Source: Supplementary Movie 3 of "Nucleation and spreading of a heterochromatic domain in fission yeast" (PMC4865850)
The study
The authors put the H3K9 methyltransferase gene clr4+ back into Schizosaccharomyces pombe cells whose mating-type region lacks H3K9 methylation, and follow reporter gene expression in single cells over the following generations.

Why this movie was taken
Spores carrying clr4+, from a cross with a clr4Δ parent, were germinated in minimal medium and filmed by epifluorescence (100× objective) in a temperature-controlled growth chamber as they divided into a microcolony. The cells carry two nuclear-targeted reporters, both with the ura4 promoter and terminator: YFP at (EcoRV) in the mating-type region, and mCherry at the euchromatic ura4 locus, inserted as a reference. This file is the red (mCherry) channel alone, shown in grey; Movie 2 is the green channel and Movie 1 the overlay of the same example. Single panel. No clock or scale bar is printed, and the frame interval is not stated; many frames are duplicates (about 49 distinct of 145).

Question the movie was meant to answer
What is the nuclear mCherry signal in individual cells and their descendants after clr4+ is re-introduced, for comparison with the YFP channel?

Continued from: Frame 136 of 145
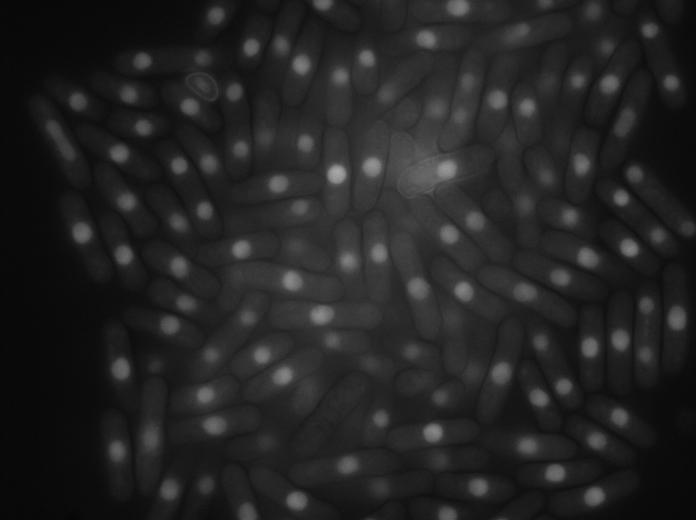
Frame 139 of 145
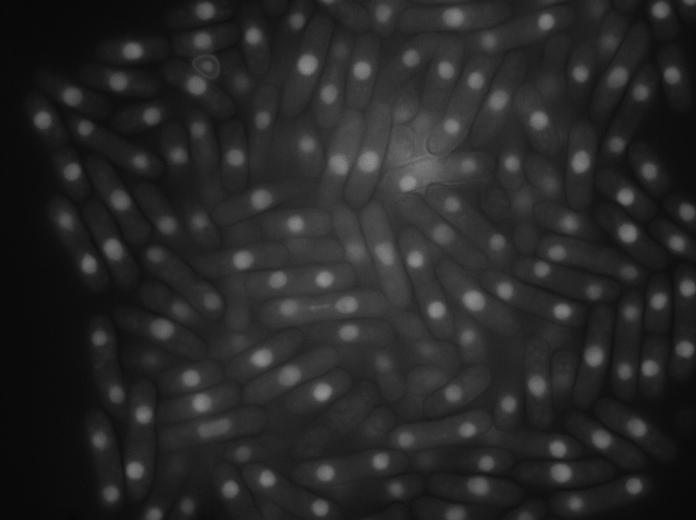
The round of mitosis that began at the margins has become a dense wave, with more than 20 cells splitting their nuclei, including nearly all those along the left edge. The four drawn-out, dimmed nuclei at the left margin, upper edge, upper right and lower left have all resolved into pairs, confirming anaphase rather than reporter loss. Of the four parallel right-margin cells, the leader now has a gap between its daughters, two neighbours have become binucleate and one still has a single nucleus, so they differ by only part of a cycle. One central cell retains a faint mCherry streak, and another lower-left nucleus is now a bar.

The live cell lying across the dead cell's glow has also divided its nucleus, so proximity to the dead cell has not stopped its cycle. One short right-interior cell shows no clear nucleus, perhaps through focus or stalling. Daughters elsewhere keep nuclear mCherry, so inheritance of the reference still holds. The lower binucleate remains stalled. The presumed spore now shows a smaller, more rounded outline, probably because neighbours have tipped it toward end-on, and has not grown out.

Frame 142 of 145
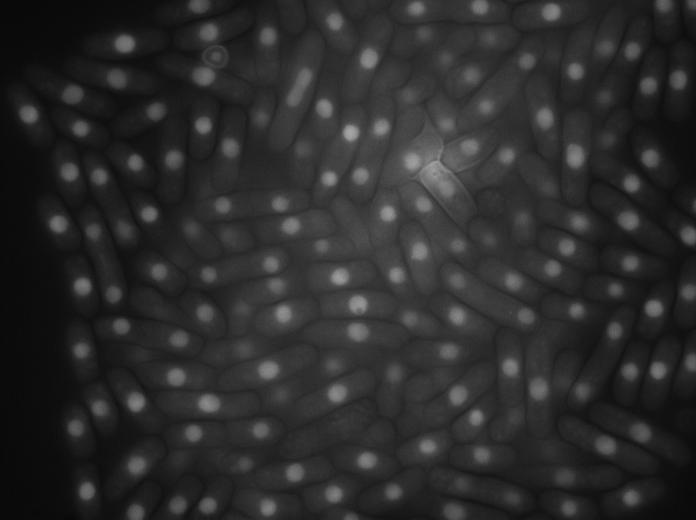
The wave has moved inward: cells that led at the left margin have mostly undergone cytokinesis, while about a dozen others, mainly interior, have split their nuclei. These include the two long cells left of the dead cell, and the last uninucleate of the four parallel right-margin cells has now caught up. The lower-left bar has become a pair, confirming anaphase, and a large upper nucleus is now a bar with mCherry still inside. The central streak has gone and its two nuclei lie in separate daughters, consistent with bridge loss before abscission.

Beside the dead cell, one probable daughter of a recent division has a sharply lit outline and one bright end but only a moderate nucleus. Autofluorescence from the dead cell, above or below the focal plane, is probably lighting it, so this is not increased reporter expression.

New daughters keep nuclear mCherry, sustaining reference inheritance. The short right-interior cell still lacks a clear nucleus and the lower binucleate remains stalled. The presumed spore is now a small round ring with a central spot, as if seen end-on, without outgrowth.

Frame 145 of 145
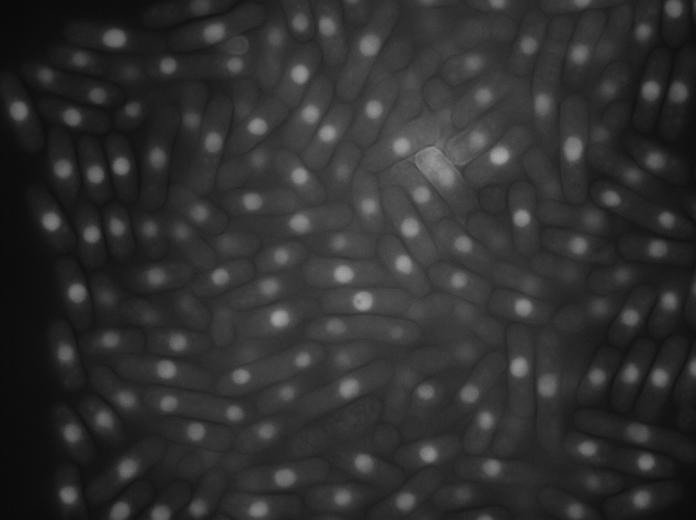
The colony is still cycling as the movie ends: the interior cells that led are completing cytokinesis while about seven others have split their nuclei. The upper bar has become two nuclei in what look like separate daughters, confirming anaphase. The long binucleates left of the dead cell have also separated, their nuclei recentring as the cells pivot. New pairs include a long cell beside the presumed spore, a long central cell, two lower-left cells and two at the right. Next to that central pair, one daughter of the cell that carried the mCherry streak has a large, bright nucleus with a small mCherry-poor spot that may be nucleolus.

The daughter lit by the dead cell stays bright overall, with its nucleus barely distinct, so its glow still cannot be read as reporter output. The short right-interior cell and lower binucleate remain stalled; the spore has not germinated.

Across successive divisions, growing lineages have kept nuclear mCherry without a clear heritable loss, though focus prevents scoring every cell. A YFP fall in these same lineages would therefore favour local silencing, but this channel cannot show it.

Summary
Fission yeast descended from a germinated spore express nuclear-targeted mCherry from euchromatic ura4 and pass it on through closed mitosis. Continued synthesis is visible: total mCherry nearly doubled between frames 1 and 37 as the cells multiplied. Two cells (frame 1) became four by frame 19, and had eight nuclei by frame 37. By frame 91 they formed 25 cells with 29 nuclei, and about 85 nuclei were present by frame 118; later cells filled the view and became hard to count. Each cycle repeated the same sequence: elongation, stretching of the labelled nucleus, separation toward the cell tips, then cytokinesis with nuclei recentring. Close relatives often divided together, but cousins drifted apart, and division became waves across the colony (frames 100–145). Three cells stalled by frame 91; one later separated into two short, dim daughters. One of these probably died around frame 106 and brightened until frame 121. From frame 127 it was only a broad glow, probably pushed out of focus by neighbours. The presumed spore never germinated.

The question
This movie largely answers the question for presence, less so for level. Growing descendants keep clear nuclear mCherry across successive divisions (frames 1, 19, 37, 91, 118, 130 and 145), and no growing lineage shows a clear, heritable loss. Nuclei dimmed early, but from frames 55 to 118 the median nuclear signal stayed roughly level, with modest spread between cells. The companion YFP film shows the contrast: in the four nuclei descended from one upper-left cell, YFP at frame 91 is several-fold below that of neighbouring nuclei, while mCherry is only slightly lower. By frame 118 nuclei with almost no YFP have about the same mCherry as the rest. That favours local silencing in those cells, though neither film shows H3K9 methylation or proves the link to clr4+. Blurred nuclei, especially from frame 127, often reflect crowding and focus, and stalled or dead cells should be excluded.

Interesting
First, the lower binucleate stayed arrested from frame 73 to the end, while its nuclei faded against granular cytoplasm. mCherry shows no clear gap for most of this time, but YFP shows a dark band across its middle from about frame 106, so a septum may have formed without separation. I am confident of the arrest, but not its cause. Septum staining, a nuclear-envelope marker and a viability dye would test it.

Second, both founders' nuclei dimmed by about a third before dividing (frames 1–7). Total mCherry fell only about 6% as the cells grew by a fifth, and nuclear YFP dimmed too, so dilution of a high starting level is the likeliest main cause. The non-growing spore's centre also dimmed by about 15%, so some bleaching is likely; confidence is moderate. Filming with varied light doses, alongside single-cell reporter RNA measurements, would separate these.

Third, the probable dead cell came from a stalled parent and brightened in both channels. Autofluorescence from degrading contents would fit. Other work finds rare deaths even in steadily growing fission yeast, with protein aggregation accelerating just before death (PMC5597794). I am fairly confident of death, less so of the signal's source. Its later spread kept most of the light, so defocus fits better than bursting. Cells without mCherry, a membrane-integrity dye and z-stacks would test this.

